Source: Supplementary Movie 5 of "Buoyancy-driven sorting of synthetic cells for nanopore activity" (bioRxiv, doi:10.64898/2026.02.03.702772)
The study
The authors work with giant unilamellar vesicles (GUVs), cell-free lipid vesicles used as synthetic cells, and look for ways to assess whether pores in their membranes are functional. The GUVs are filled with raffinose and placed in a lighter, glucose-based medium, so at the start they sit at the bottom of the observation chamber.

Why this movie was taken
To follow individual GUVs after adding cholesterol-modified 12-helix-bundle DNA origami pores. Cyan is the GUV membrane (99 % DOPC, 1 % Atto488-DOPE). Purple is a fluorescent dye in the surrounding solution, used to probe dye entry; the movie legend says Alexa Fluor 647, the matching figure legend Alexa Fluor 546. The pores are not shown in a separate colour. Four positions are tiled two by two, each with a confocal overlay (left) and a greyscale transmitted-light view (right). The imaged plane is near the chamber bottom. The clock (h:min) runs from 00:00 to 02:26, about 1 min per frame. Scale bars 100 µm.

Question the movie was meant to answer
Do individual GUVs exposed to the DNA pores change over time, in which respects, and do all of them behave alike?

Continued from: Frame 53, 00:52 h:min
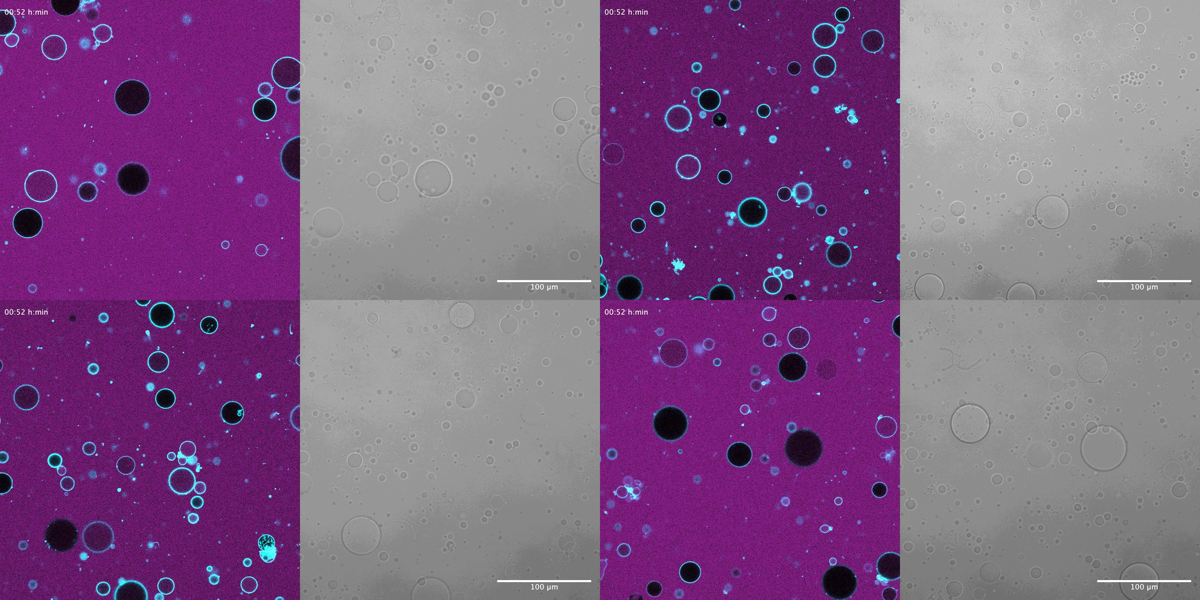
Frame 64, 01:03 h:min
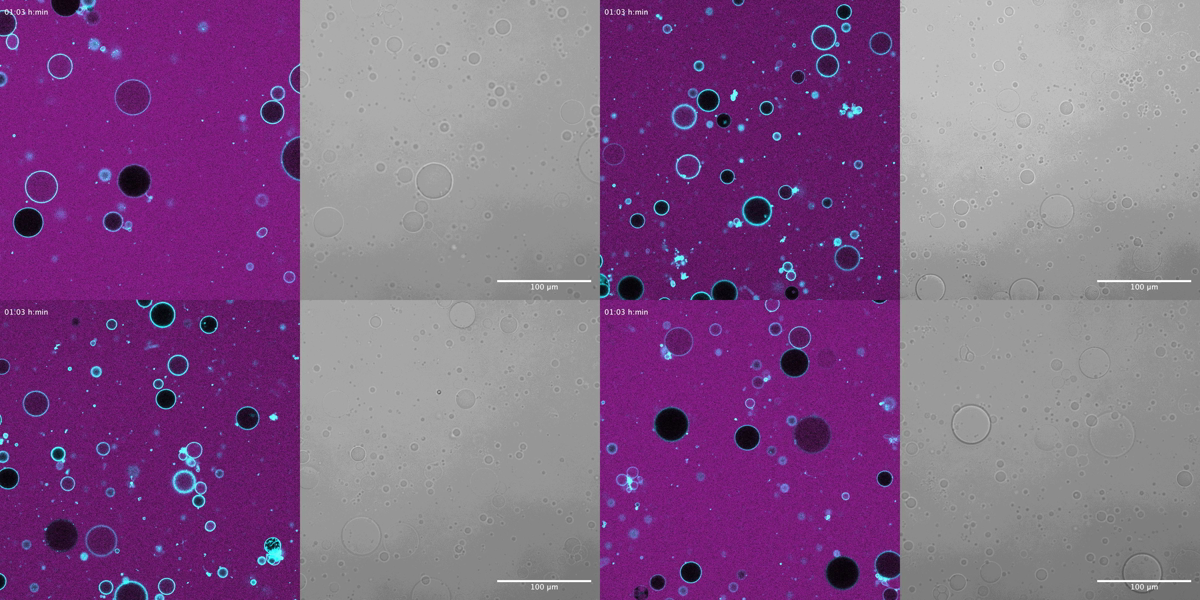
Dye is now entering GUVs that excluded it for most of an hour. In the upper-left position, the large vesicle that had turned dim by 00:52 fills steadily to nearly 80 % of the medium's dye level by 01:03, with its size and round shape preserved. Its similar-sized neighbour stays black with a crisp transmitted-light rim. The filling vesicle's outline halves when the dye is only about a fifth of the way in, so small sugars probably exchange ahead of the bulkier dye.

The biggest GUV in the lower-right position now leaks clearly and faster than before, and its transmitted-light outline fades almost away, while the next largest stays sealed. In the lower-left touching pair, the late-leaking partner rises to a third by about 00:59 and then stops gaining dye. The largest brightly rimmed upper-right GUV begins a slow leak of its own.

Lift-off continues in the upper-right position. Two filled, brightly rimmed GUVs blur and contract to fuzzy patches, then leave the plane by about 01:03, while dark neighbours remain. A large filled GUV in the upper-left position still stays down, so adhesion or incomplete raffinose loss may hold it.

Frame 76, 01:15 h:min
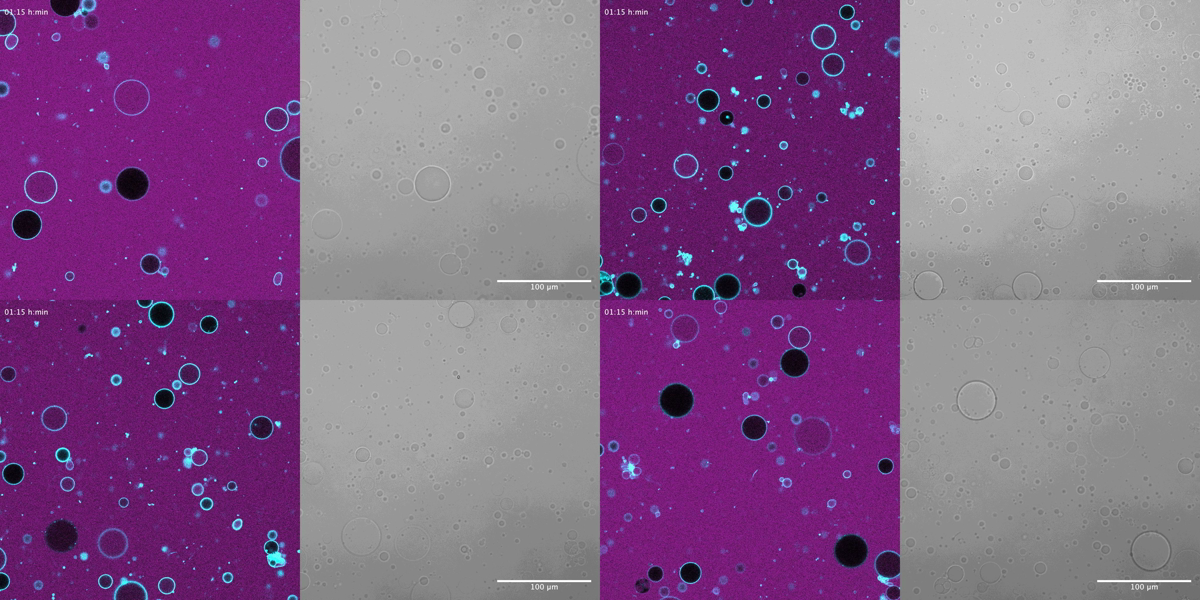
Lift-off now recurs in three positions, while dye entry also continues. A filled GUV in each of the upper-left, upper-right and lower-left positions blurs, contracts to a fuzzy patch over a few minutes and leaves the plane by about 01:08–01:11. In the upper-right case a black neighbour of similar size stays sharp, so loss of raffinose from the permeabilised lumen explains the departure better than a general upward flow.

The biggest GUV in the lower-right position fills steadily until it approaches the medium's dye level, keeping its size and round shape. A smaller dark vesicle beside it starts a slow leak, its lumen lifting from near-black to dim by 01:15, and the largest brightly rimmed upper-right GUV reaches about two fifths.

In the lower-left touching pair, by contrast, the late leaker holds at a third of the medium's dye until about 01:11, and its transmitted-light outline also stops fading. Sugars and dye stalling together suggest that its openings closed for about ten minutes, so permeability can be transient.

The next largest lower-right GUV remains black yet drifts roughly 25 µm, while its filled neighbour hardly moves, so mobility again fails to report density loss.

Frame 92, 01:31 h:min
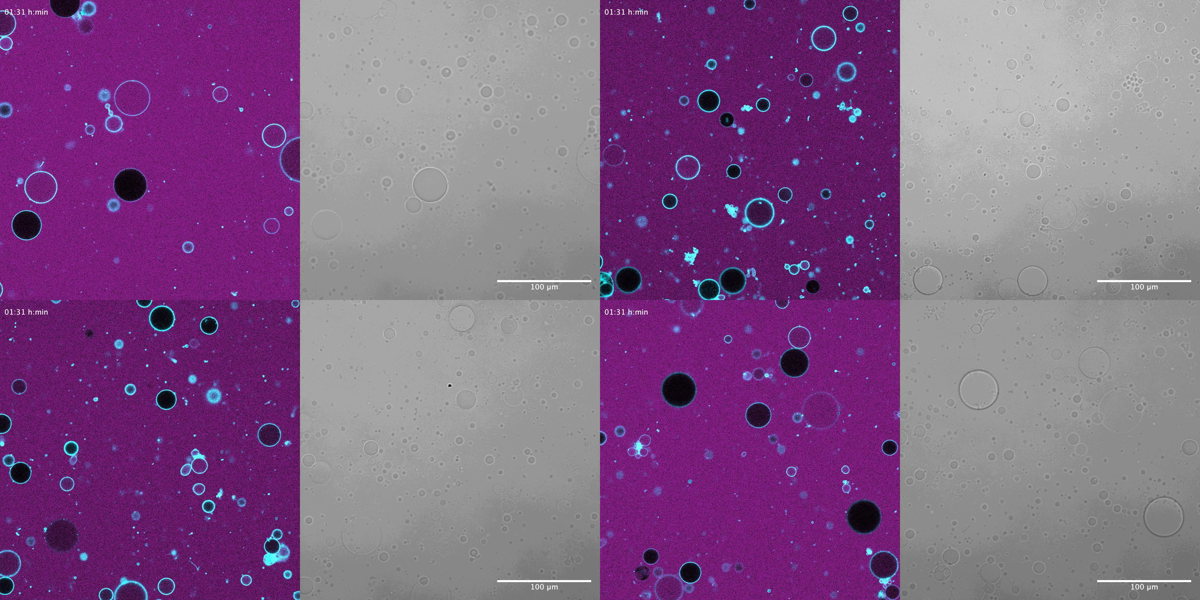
Lift-off now dominates, as GUVs that filled earlier leave the floor one after another while sealed ones stay. In the lower-left position, two filled vesicles blur and shrink from about 01:20 and are gone by 01:26. One of them is the first-filled partner of the touching pair, and its less-filled partner stays in plane, so departure follows permeabilisation within one pair. A third drifts sideways and is a fuzzy patch by 01:31. In the upper-right position, a filled GUV blurs from about 01:23 and vanishes by 01:31, while the black vesicles near it stay sharp. Slow collapse remains possible.

The remaining partner resumes filling, from under two fifths to nearly three fifths of the medium's dye, and its transmitted-light outline falls to about a fifth of its early strength. The mid-sized lower-right leaker instead stalls at about 30 % from 01:17, as if its openings had closed. A black upper-left GUV near the edge may be starting: its dye barely rises, but its outline weakens by a third.

The biggest lower-right GUV is nearly indistinguishable from the medium but remains in plane, as do two large filled ones in the upper-left position. The two large black lower-right GUVs still exclude dye and keep crisp outlines, although one drifts far, so mobility does not imply permeability.

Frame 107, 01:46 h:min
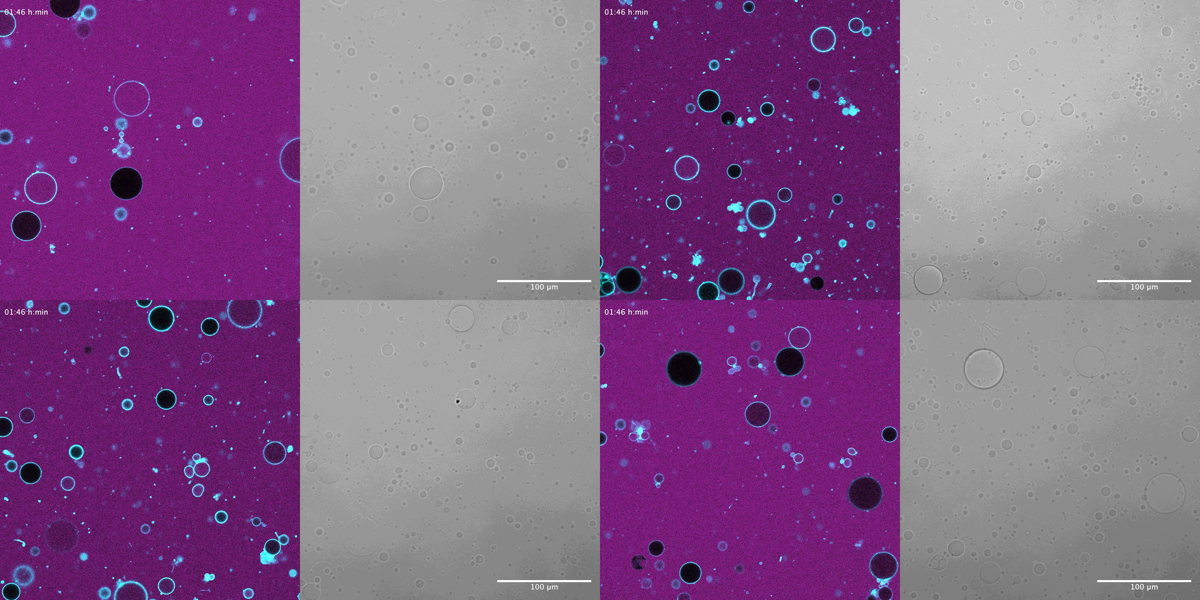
Permeabilisation has reached one of the two large black GUVs in the lower-right position after more than an hour and a half. Dye entry starts around 01:37, reaches about a quarter of the medium's level by 01:42 and a third by 01:46. Its transmitted-light outline fades more steeply, halving by about 01:44, which again fits small sugars exchanging ahead of the bulkier dye and makes dye exclusion an incomplete test of sealing. The black upper-left GUV near the edge now leaks visibly as well, its outline already reduced to about a third, and a large black upper-right GUV starts at about 01:40. Sharp fluorescent rims make defocus a poor explanation.

The mid-sized lower-right vesicle breaks its stall: after about 25 minutes at 30 %, it takes up dye abruptly from about 01:44 and passes half by 01:46. Openings can therefore close or be lost and later reappear. The other large black lower-right GUV keeps its crisp outline.

The biggest dye-filled lower-right GUV, long held down, now contracts from about 01:36 and is gone by 01:44, probably lifting off. Filled GUVs in the upper-left and upper-right positions also blur and disappear. The large filled upper-left GUVs that remain show that departure is still delayed or prevented in some vesicles.

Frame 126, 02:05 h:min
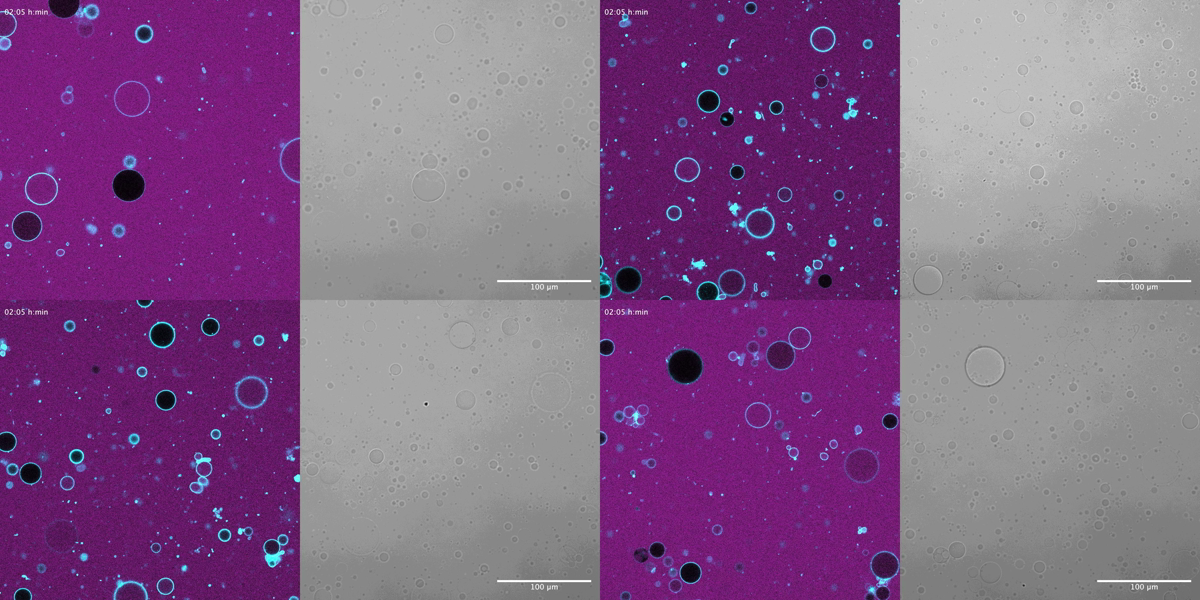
Permeabilisation is still spreading after almost two hours, and the GUVs respond at very different rates. In the lower-right position, the mid-sized vesicle that had stalled at 30 % completes its surge, going from half to nearly 90 % of the medium's dye level by about 01:49, probably because pores were added or a defect widened. The large late leaker there needs the whole interval to climb from a third to about 80 %. A black GUV nearby starts filling at about 01:49–01:52 and is intermediate by 02:05, still round; its transmitted-light outline keeps its strength until then and fades as the dye enters. A large upper-right GUV goes from under a third to about two thirds, and the edge GUV in the upper-left position slows at just over two fifths. The largest lower-right vesicle stays black with a crisp outline.

Lift-off probably continues in the lower-left position, where a GUV about two-thirds filled blurs from about 01:56, shrinks to a fuzzy patch and is gone by 02:05, so full dye equilibration is not required. Another filled GUV there drifts roughly 85 µm as its rim softens, while dark neighbours move less. The large filled upper-left GUVs remain down, probably held by adhesion.

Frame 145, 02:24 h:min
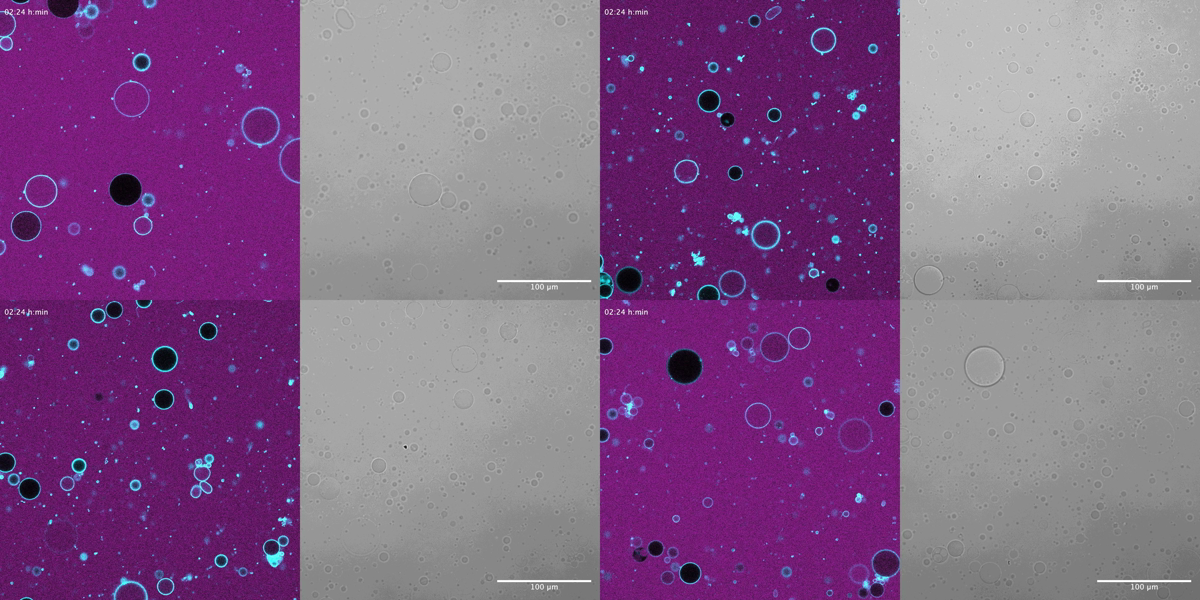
Density loss is probably still carrying permeabilised GUVs off the floor. In the lower-left position, the large dye-filled vesicle that had been drifting with a softening rim contracts steadily, is a fuzzy patch by 02:14 and gone by 02:18, while the black GUVs keep sharp sections. A smaller filled one in the upper-right position blurs from about 02:08 and disappears too. The late-leaking lower-right GUVs move closer to the medium's dye level. The dim upper-left GUV barely gains and levels off at just under half, so its pores have probably stopped conducting.

A large black lower-left GUV shows the opposite mismatch: its lumen has never admitted detectable dye and its fluorescent section stays sharp, yet its transmitted-light outline has faded to less than half its early strength. Very small openings might pass sugars but not dye, though a slow optical change is possible.

Lift-off is not the only vertical movement. Beside the black upper-left GUV, a fuzzy patch at 02:14 becomes a sharply rimmed, filled vesicle by 02:18, which suggests it came down into the plane, perhaps tethered by the adjoining small vesicles. Another large filled GUV drifts in, sharp until about 02:21, then starts to contract. The largest lower-right GUV still excludes dye, with a crisp outline.

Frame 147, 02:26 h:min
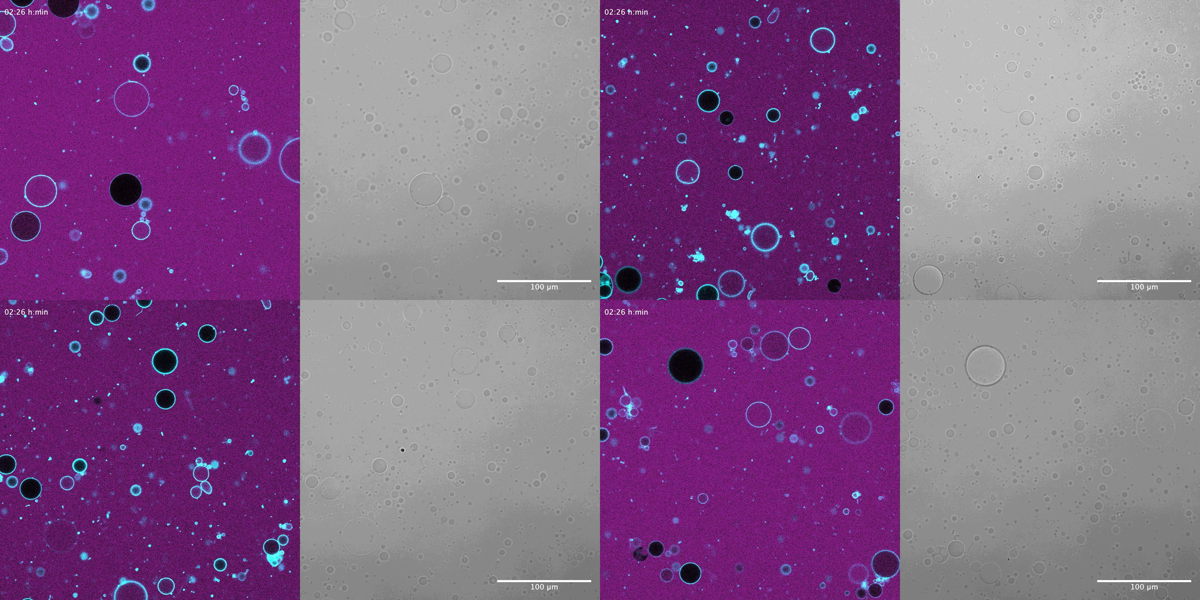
Two more dye-filled GUVs are probably leaving the floor as the movie ends. In the upper-left position, a large vesicle that was still fairly sharp at 02:24 drifts roughly 25 µm, and its rim softens as its section contracts. A filled GUV in the lower-right position blurs and shrinks slightly too. The black GUVs in both fields keep sharp, unchanged sections, so a focus shift is unlikely. Both vesicles are still in plane, so their departure is not seen.

Dye levels barely change in two minutes: the dim upper-left GUV stays dim and the largest lower-right GUV stays black with a crisp outline.

Individual GUVs therefore change in dye content, optical contrast and height, but not alike: some fill within minutes, some after more than an hour, and some never visibly. Varying numbers of working DNA pores would explain this, and loss of raffinose the lift-off. Without a pore-free control or labelled pores, spontaneous defects cannot be excluded.

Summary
GUVs are lipid-only compartments whose DOPC bilayer, reported by Atto488-DOPE, holds dense raffinose in and dye out until pores or defects open. At 00:00 most large GUVs have near-black lumens, although some smaller ones already contain dye. One vesicle fills by 00:03, and several leak from the start while staying round. New leaks keep appearing: in large upper-left vesicles around 00:13–00:18 and 00:48, in the biggest lower-right one around 00:48, and in another there around 01:37. Across the four fields, dark lumens in the plane fall from 57 to 13 by 02:20, some of them by drifting out of view. Transmitted-light outlines usually fade ahead of the dye, as expected if raffinose and glucose exchange first. From about 00:13–00:18, and repeatedly after 00:36, dye-containing GUVs blur, contract to fuzzy patches and leave the plane, while nearby black ones stay sharp. Loss of excess density probably explains this: equilibrated lumens would be near neutral buoyancy, so weak flow could lift them. At 02:26 several GUVs still exclude dye, and some filled ones remain near the floor.

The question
The movie clearly shows that individual GUVs change in dye content, optical contrast and position, and that they do not behave alike. In the lower-left touching pair, one partner leaks from about 00:20 and leaves the plane by 01:26, while the other starts only after 00:41 and stays. By 01:31 the biggest lower-right GUV is nearly equilibrated, while another large one is still black with a crisp outline at 02:26. Lift-off is supported by the shrinking patch at 00:41, but it is inferred from a single plane. Sideways drift does not report it, since black GUVs drift too. The movie only partly answers whether DNA pores cause these changes: pores are unlabelled and no pore-free control is shown, so spontaneous defects or slow collapse could contribute.

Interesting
1. Sugars probably exchange before dye. In 16 leaking GUVs followed individually, the outline had lost half its strength when dye had made only 6–27 % of its rise (median 17 %), while the largest sealed lower-right GUV kept its outline. One lower-left GUV lost over half its outline by 02:24 without admitting dye. I am fairly confident of the order; outline strength may not scale simply with sugar content. Dyes of graded size with quantitative phase imaging would test this.

2. Permeability changes in steps. An upper-left GUV jumps from under a third to three quarters between 00:22 and 00:24. A lower-right one stalls at about 30 % from 01:17 to 01:41, then nearly fills between 01:45 and 01:49. A lower-left one pauses at a third from 00:59 to 01:11. Pores may close, detach or insert cooperatively, or defects may open and reseal. The time courses are fairly certain, their cause is not. Labelled pores and fast influx recording, with pore-free controls, would help.

3. Filling and departure are loosely coupled. One filled upper-left GUV stays in plane from 00:41 to 02:26, while a lower-left one about two-thirds filled leaves by 02:05. Adhesion, tethers or remaining raffinose could explain this. I am confident of the mismatch, less of its cause. Passivated floors and z-stacks could separate adhesion from density.

